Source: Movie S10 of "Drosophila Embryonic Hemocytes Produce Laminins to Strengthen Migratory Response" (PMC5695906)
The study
The authors use live imaging, genetics and cell transplantation in Drosophila embryos to ask what laminins, which are extracellular matrix proteins, do in the migration of hemocytes (embryonic macrophages), and where those laminins come from.

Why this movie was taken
It is a photobleaching (FRAP) experiment in a live embryo, in a region where hemocytes are undergoing lateral migration; the matching figure gives stage 14, over the ventral nerve cord. Magenta, labelled Macrophages, is mCherry-Moesin, an actin-binding reporter expressed in hemocytes. Green is LanB1-GFP, a tagged laminin subunit expressed from a fosmid. White is overlap of the two. Single panel; the white box in the first frame presumably marks the bleached area. Arrows may appear. Scale bar 10 µm. The printed clock runs from 0:00:00 to 0:01:00; the frame interval is not stated and the clock may not be calibrated to real time.

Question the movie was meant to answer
What happens to the LanB1-GFP signal in the bleached area over time, and where is any signal relative to the hemocytes?

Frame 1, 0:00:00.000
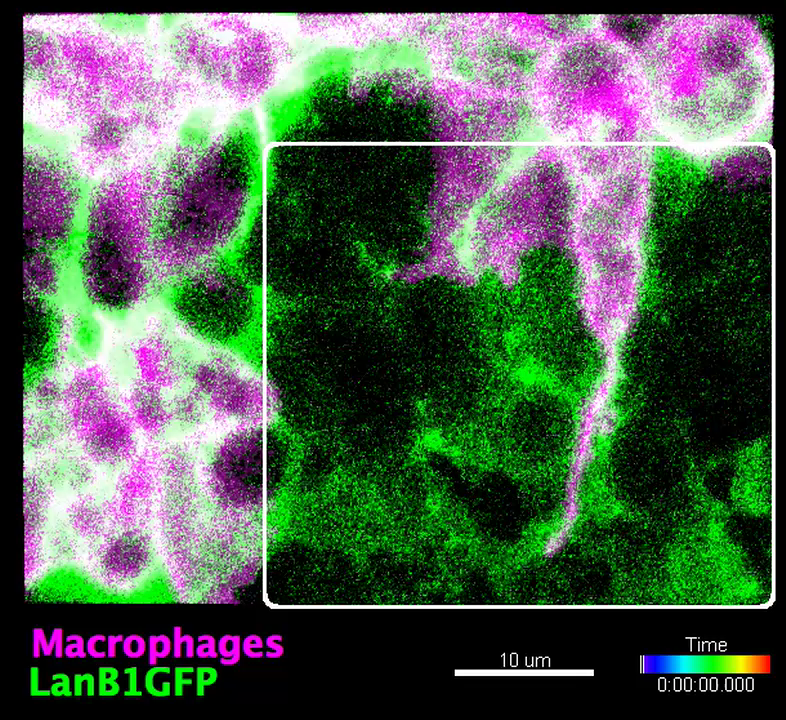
Hemocytes, the embryo's macrophages, are spreading laterally over the ventral nerve cord, through tissue spaces containing laminin. LanB1 is Drosophila's only laminin β chain; from other work, it assembles with α and γ chains before efficient secretion, and secreted laminin both fills the narrow fluid space in which hemocytes crawl and builds into matrix (PMC5714436). Because the fosmid tags LanB1 in any cell that expresses it, GFP alone cannot name the source.

The boxed area has not visibly been bleached: LanB1-GFP crosses its border without a step and is strong inside it. There it forms a bright band beside one hemocyte and a mesh of patches around dark oval profiles, probably unlabelled cells. One hemocyte reaches into this ground, its body tapering into a slender, Moesin-rich process about 15 µm long, with laminin along its flanks. Laminin also lies well away from any labelled hemocyte, so contact with a hemocyte is not needed to hold it there. In the crowded hemocytes outside, saturation and optical blur prevent separating laminin inside cells from laminin on their surfaces. This is the native pattern against which bleaching and recovery should be judged.

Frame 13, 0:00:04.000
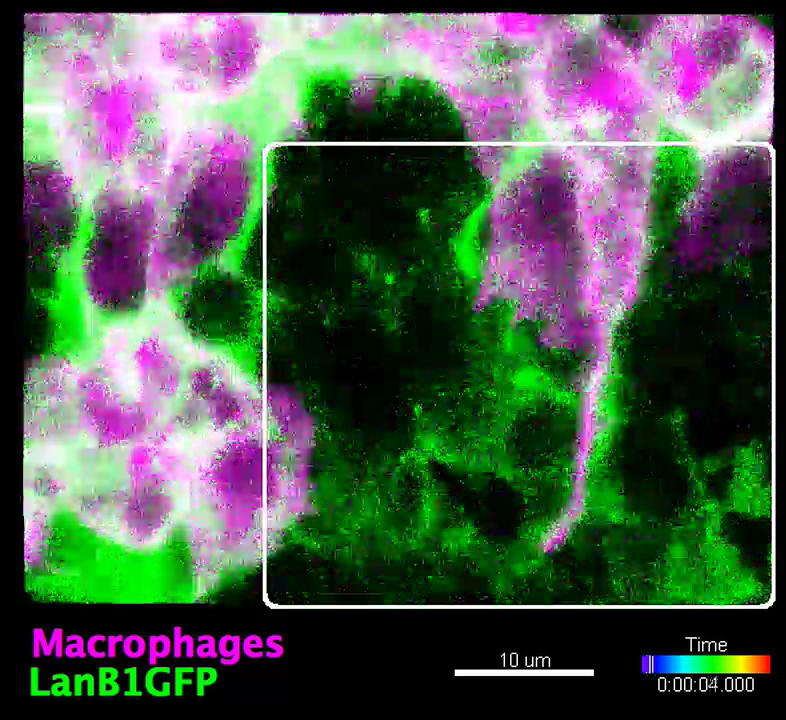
Hemocytes are extending over laminin-bearing ground while the laminin itself stays put. Beside the slender process, a broad, Moesin-rich lamella advances about 7 µm along the process base, while hemocyte material on its far side withdraws. The process tip stays put, so it may be anchored and guiding the spread. From the neighbouring cluster, a hemocyte first pushes out a pointed protrusion, then broadens it into a lobe; another enters from the opposite side. Actin polymerisation probably drives these advances. Several micrometres in four seconds is too fast for hemocytes, so the clock probably counts in minutes; the authors' companion movie of lateral migration also gives three frames to each clock minute.

The LanB1 band beside the lamella was present at the start and now stands clear largely because the overlying hemocyte has retreated, placing this laminin outside that cell's labelled area. Elsewhere the patches keep their shapes and nearly their brightness, so the laminin pattern is steadier than the cells crossing it, although old and new molecules could be exchanging unseen. The advancing hemocytes carry some overlapping laminin signal, but have left no clear new deposit.

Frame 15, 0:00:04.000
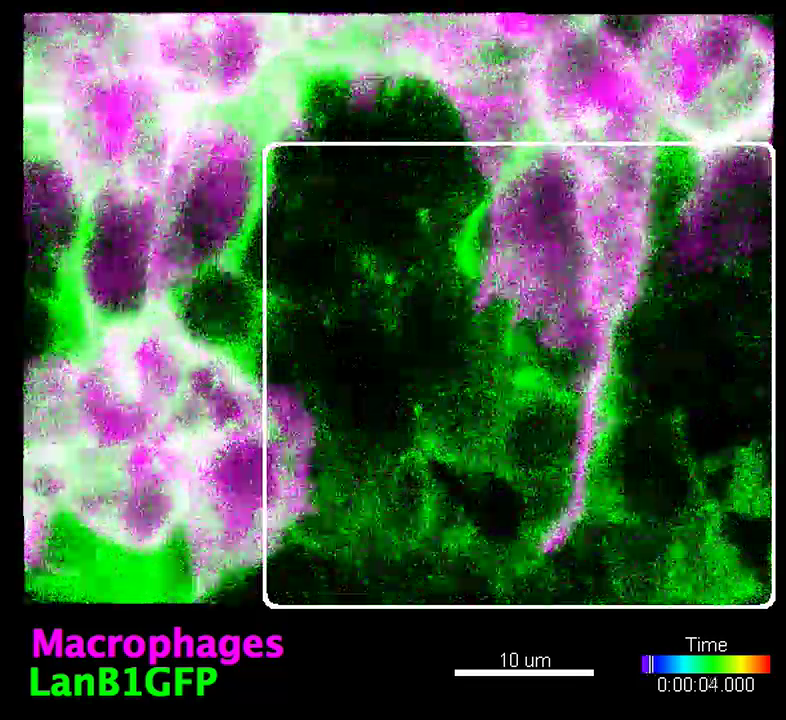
Neither the hemocytes nor the laminin visibly changed. The lamella's ragged front, the process tip and the lobe entering from the neighbouring cluster hold their positions, and the LanB1-GFP patches keep their shapes and brightness. The clock has not advanced, so this is probably the same time point shown again. It therefore cannot be read as a pause in migration or as evidence that the laminin is stable.

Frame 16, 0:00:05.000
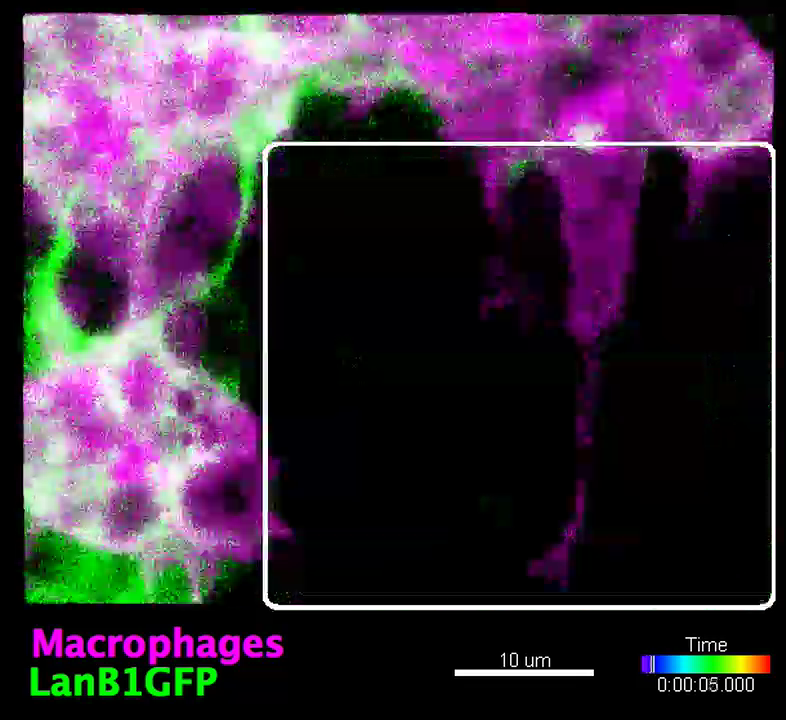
The bleach happens now: LanB1-GFP almost vanishes inside the box, falling to about 1% of its displayed level, including the band beside the lamella and the patchy matrix around the process, while it stays strong around the hemocytes on the unbleached side. The laser destroys GFP fluorescence, not laminin, so hemocytes probably still contact the same, now dark, matrix. Returning signal must therefore be laminin newly secreted, carried in by cells or diffused in from outside.

The tapering hemocyte survives, its Moesin-rich body and process dimmer but continuous. The process tip has splayed into a small foot and reached 2–3 µm farther, so actin remodelling continues. The lamella beside it is reduced to faint fragments, and the neighbouring cluster's lobe has shrunk; mCherry bleaching or retraction could explain both.

Laminin overlap also falls in hemocytes just beyond the box, so bleaching probably spilled over, but one compact bright spot remains in the tapering cell's body at the box edge. This is the baseline for recovery.

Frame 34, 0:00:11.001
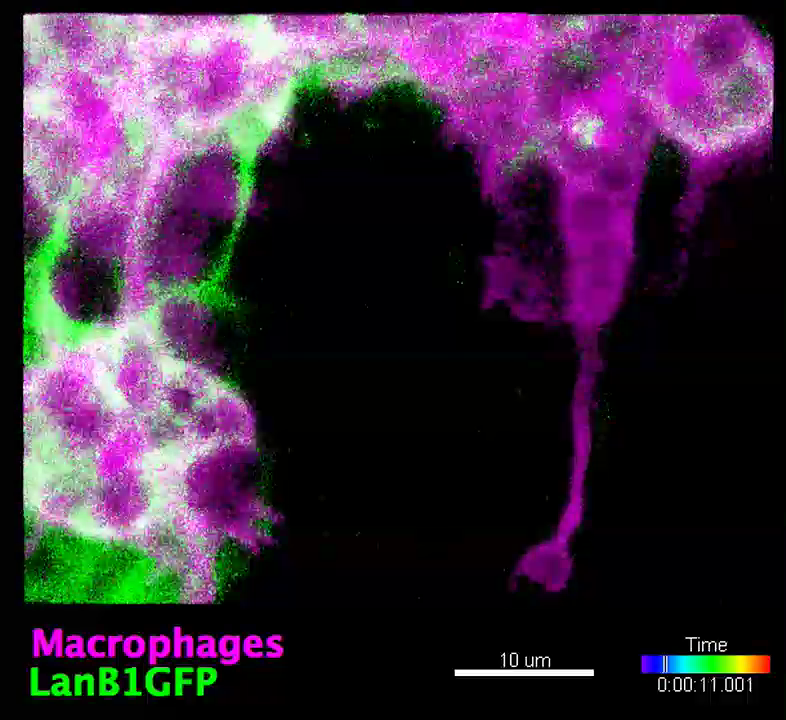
The tapering hemocyte refills with mCherry-Moesin while the laminin around it stays dark. Its body and process regain signal progressively, the splayed foot rounds into a compact bulb, and the lamella beside it returns last as a ragged sheet. Unbleached reporter probably diffuses in from the part of the cell outside the box and rebinds actin as filaments turn over. This suggests that much of the lamella's earlier loss was bleaching, though some regrowth is likely too.

LanB1-GFP shows no convincing rise in the matrix or along the process, and the bright laminin bands still end sharply near the box edge. Laminin here is therefore not exchanging quickly with its surroundings, as expected if much of it is bound into a network. A freely mobile pool is not excluded, because in other work laminin over the nerve cord has a substantial mobile fraction (PMC5714436). Any delivery by this hemocyte remains below detection.

Just outside the box, the rounded hemocyte that lost laminin signal to spillover has not regained it. In the neighbouring cluster, thin strands broaden into a protrusion across unbleached laminin.

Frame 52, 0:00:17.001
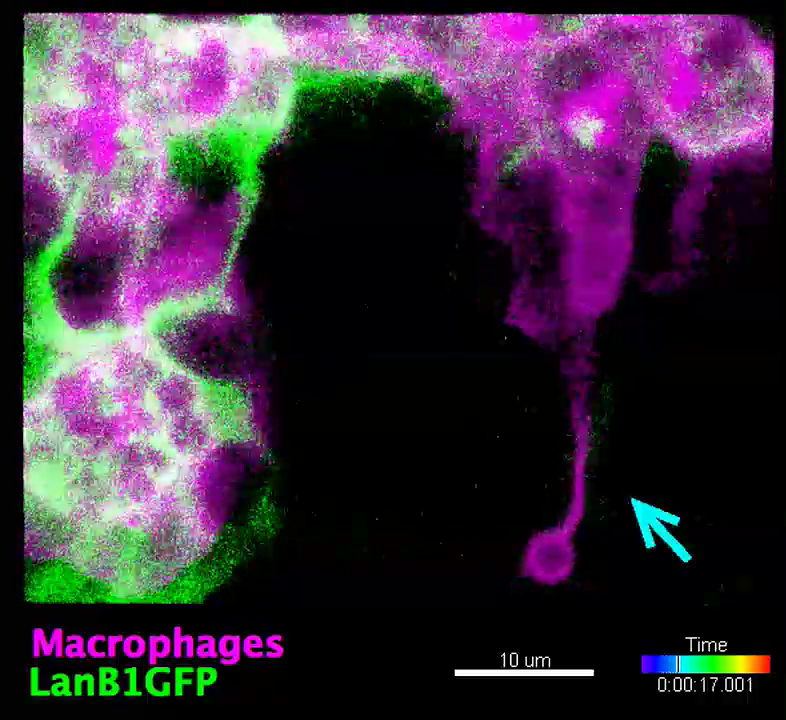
The first hint of laminin return appears beside the tapering hemocyte's process: a weak LanB1-GFP haze builds along one flank, near where the arrow now points, while the wider bleached space stays dark. Its position fits local secretion or deposition by this hemocyte, but it is barely above background and could also come from unseen cells or incompletely bleached matrix. The haze lies next to the Moesin signal rather than clearly within it.

The process thins and loses Moesin signal near its base as its foot rounds into a smooth bulb with a Moesin-rich rim. The adjoining lamella narrows toward the cell body, so this hemocyte is partly withdrawing its front, probably through actin disassembly and contraction.

In the unbleached cluster, hemocytes round up or shift, and laminin bands tighten around an enlarging oval profile. Stronger laminin signal at the box edge emerges mainly where hemocytes pull back, so it probably reflects uncovering or movement of existing laminin more than new deposition.

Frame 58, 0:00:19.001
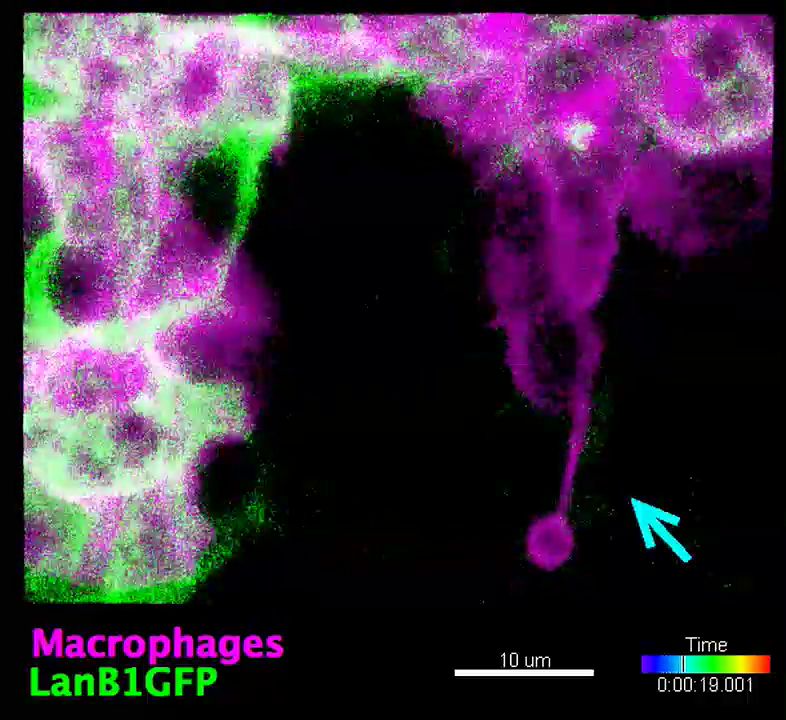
The tapering hemocyte is advancing again, reversing its recent partial withdrawal: its lamella spreads about 5–6 µm down the process in two steps, first as a ragged sheet along the base, then as an open loop that rejoins the shaft. Actin polymerisation at the sheet's margin probably drives this. Meanwhile the process straightens and its bulb draws back about 1 µm, suggesting tension along the shaft. The earlier retreat was therefore part of a cycle of extension and retraction.

A faint LanB1-GFP patch now appears a few micrometres ahead of the cell's side lamella, near the place where the bright band lay before the bleach and where no labelled membrane yet reaches. Laminin can therefore return to an old site without renewed hemocyte contact, probably by diffusing to it and binding. The weak haze beside the process persists, making random noise less likely, but it barely strengthens, so local hemocyte secretion remains plausible but unproven.

A second hemocyte broadens its protrusion beside the tapering cell, and one from the neighbouring cluster bulges into the bleached space without clearly carrying laminin there. Within that cluster, Moesin disappears from an oval profile, probably exposing an unlabelled cell or space as a hemocyte shifts.

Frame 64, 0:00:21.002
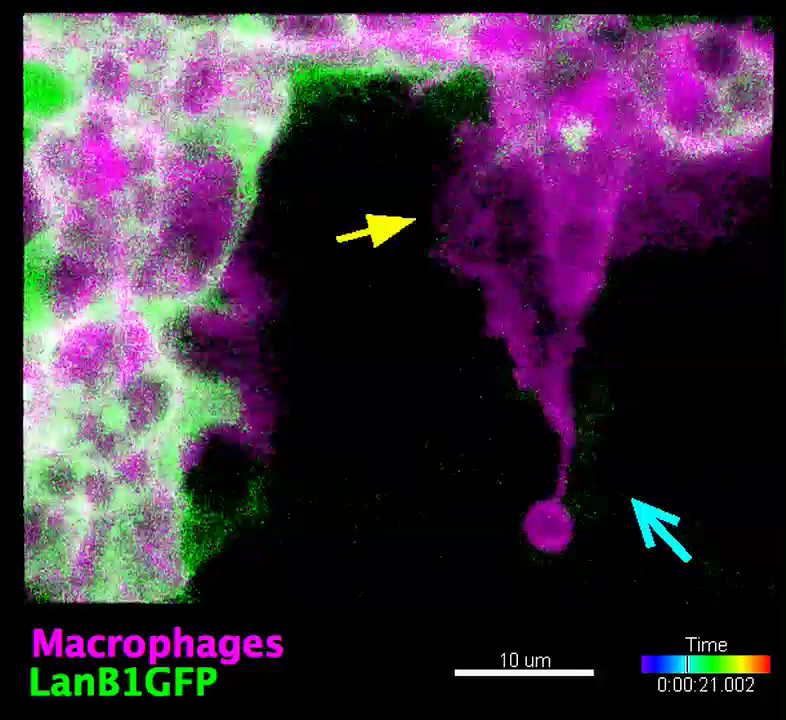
A hemocyte opens a second front: beside the tapering cell's base, a broad lamella spreads about 4 µm sideways into the bleached space, where the new arrow points. Most of this advance comes in the first step. The sheet is thin and weak in Moesin, consistent with a flat, actin-driven lamella. Its edge stops near the faint LanB1-GFP patch that appeared ahead of it, so the specks there were not brought by this advance, and the rest of the covered ground stays nearly dark. Membrane contact does not immediately restore laminin. Meanwhile the open loop on the process collapses to a ragged strand, then fills into a wedge. The bulb draws back another micrometre or so as the free shaft shortens, suggesting continued tension.

The haze beside the process persists without convincing growth. Near the box edge, a hemocyte withdraws and uncovers a weak laminin patch, probably existing matrix rather than new secretion. In the neighbouring cluster, Moesin fills the previously dark oval beside the laminin band, so a hemocyte has probably moved into that space.

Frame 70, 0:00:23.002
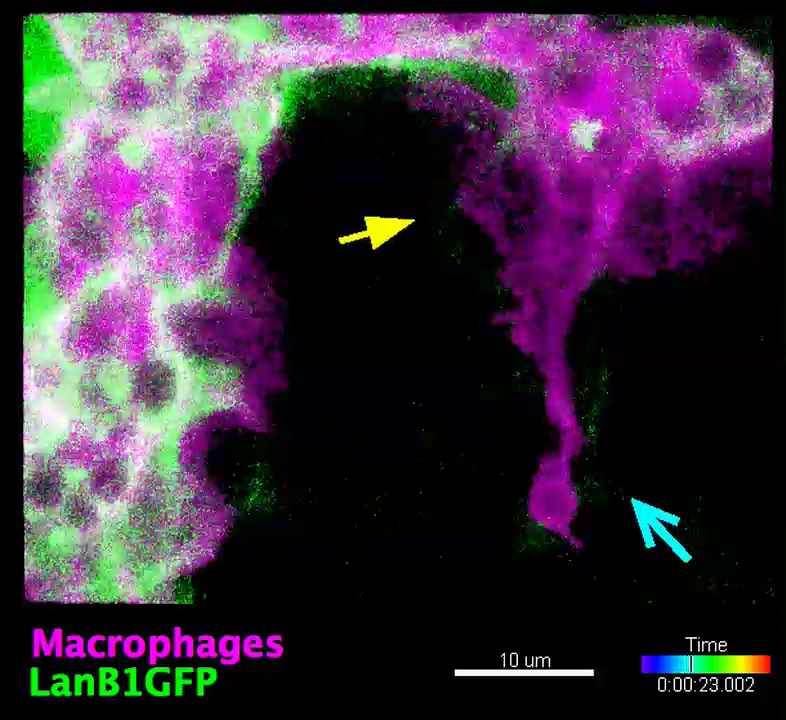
The hemocyte now withdraws the side lamella it had just extended, and faint LanB1-GFP specks lie along the 2–4 µm strip it vacates, beside the upper arrow. This need not be a deposit left by the visit: a patch at the same place was already returning before the lamella arrived, and it is hardly brighter after contact. The match between cell margin and laminin could instead mean that the lamella reached out to a site that holds laminin.

The haze along the process stands out a little more, and a similarly faint patch now lies beside the bulb. The bulb draws back another 1–2 µm and elongates while the shaft thickens. A spike first buds from its far end, then lengthens to about 2–3 µm, probably by renewed actin polymerisation, so the tip is not merely collapsing.

On the tapering cell's opposite side, a lamella pushes forward. Hemocytes of the neighbouring cluster also broaden into the bleached space, partly covering the weak laminin patch at its edge, but the open space ahead stays dark.

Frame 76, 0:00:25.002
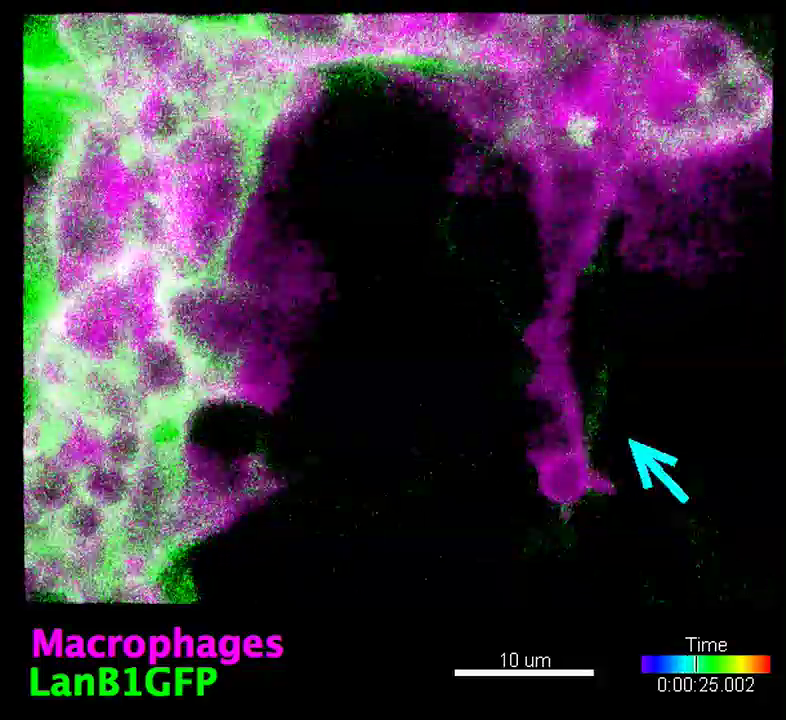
The tapering hemocyte strips back the membrane sheets flanking its process, and weak LanB1-GFP now lies along ground they have left. First its side lamella parts from the shaft; then a gap opens on the opposite flank, leaving a narrow stalk. Faint laminin specks roughly trace the lamella's former margin, where laminin had begun to return before the cell reached it, and the haze on the other flank now extends from near the base almost to the bulb. Both traces lie close to laminin that was present before the bleach, so refilling of old sites explains them as well as fresh deposition by this cell does.

The bulb retreats about 2 µm as the shaft thickens. Its distal spike shrinks to a stub with slight laminin overlap while a side spur grows about 2 µm, so the tip is probably reorienting its actin growth.

Neighbouring hemocytes spread a thin lamella 3–4 µm into the bleached space without obvious laminin. Others creep over the bright edge band, so its narrowing is probably coverage rather than laminin loss.

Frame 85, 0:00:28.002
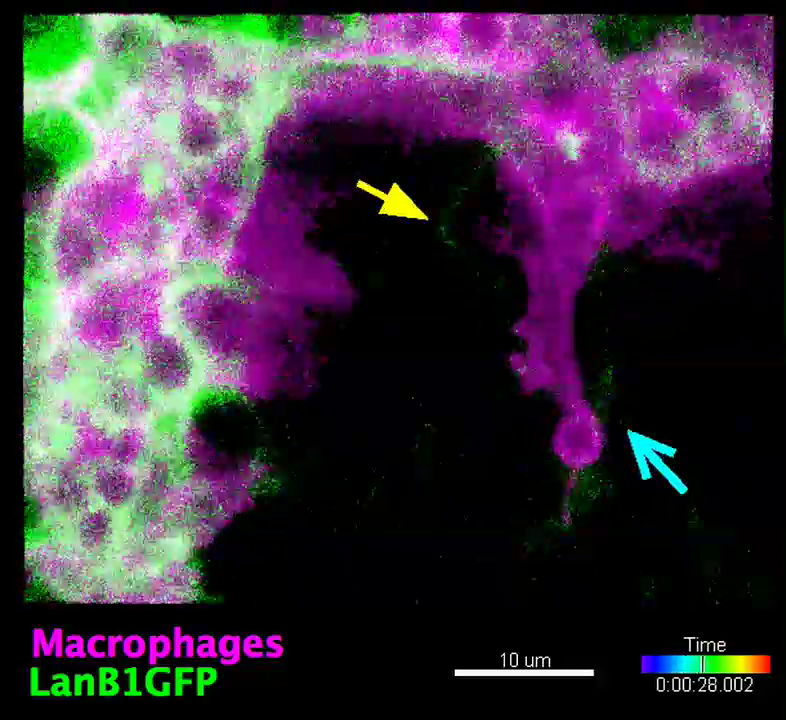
The tapering hemocyte pulls its front back, and the laminin around it behaves in two ways. The weak LanB1-GFP arc at the yellow arrow, along the margin its side lamella reached before withdrawing, holds its position as membrane shifts nearby and brightens only slightly, so it is probably bound to matrix. Beside the bulb, by contrast, a brighter patch builds up and lies progressively closer to the cell body as the bulb retreats, so some laminin there may be travelling with the cell, or filling the space it holds open.

The bulb retreats about 3 µm and rounds up while the shaft thickens, suggesting contraction returns material to the cell body. The side spur disappears, but a thin Moesin-rich thread still reaches near the old tip, probably a retraction fibre anchored to matrix. Weak laminin lies beside it on the vacated ground.

Other hemocyte sheets advance: one spreads about 4 µm from the box edge, mostly in one step, and the neighbouring cluster pushes out a lobe. Neither visibly carries laminin, so recovery remains sparse.

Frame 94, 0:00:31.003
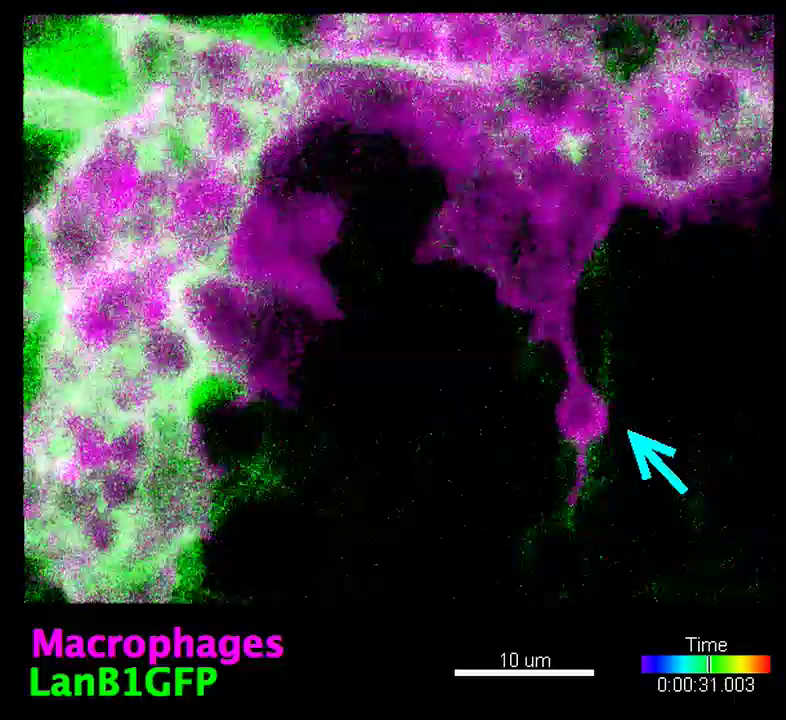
The tapering hemocyte pushes its side lamella back over ground it had left, reaching the faint LanB1-GFP arc and then covering it. The sheet widens slightly, jumps to the arc, then passes it by a micrometre or two, advancing 4–5 µm in all, probably by renewed actin polymerisation. The arc stays where it was, and its GFP persists beneath the membrane, slightly stronger than before, so this laminin is masked rather than lost and is probably matrix-bound. Reuse of it as a foothold is a guess.

On the opposite flank, a lamella withdraws 2–3 µm, and the laminin trace along the process now shows more continuously from base to bulb. The bulb retreats another 1–2 µm while its shaft thins to a thread. The brightest LanB1-GFP, just beyond the bulb, moves back with it by about 2 µm, while weaker laminin stays along the trailing fibre. A bound trace and a moving patch therefore coexist beside the same cell.

In the neighbouring cluster, a hemocyte withdraws from a weak laminin patch at the bleach edge, so uncovering probably explains much of its greater visibility.

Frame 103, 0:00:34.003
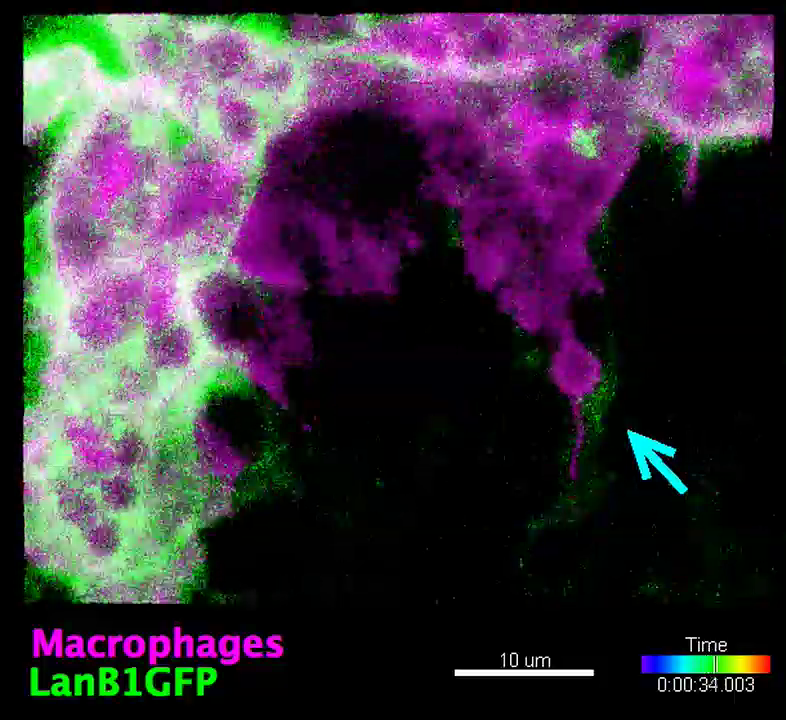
The tapering hemocyte reels its tip in, and the brightest laminin beside it comes along. The bulb retreats steadily by about 3 µm while the cell body spreads down the shaft, which thins and almost disappears, leaving the bulb close to the body. The thread beyond it gives up about 2 µm. The main LanB1-GFP patch keeps its place just behind the bulb, shifting about 3.5 µm toward the cell, and signal on the ground where the bulb had been falls by roughly half. A moving patch argues that part of this laminin is not fixed in matrix. It could ride on the cell or be dragged by it; in other work, soluble laminin forms fluctuating halos where hemocytes hold the nerve cord and epidermis apart (PMC5714436). A weaker trace past the withdrawn thread tip stays put, so some laminin probably is matrix-bound.

The rounded hemocyte beside the tapering cell withdraws its thin lamella by about 5 µm, leaving a Moesin-rich thread, probably a retraction fibre, and a faint laminin fringe at its new edge. The tapering cell's other flank also pulls back.

Between them and the neighbouring cluster, a lamella first surges about 5 µm into bleached space, then becomes ragged. It brings no visible laminin, so membrane contact alone does not restore the signal.

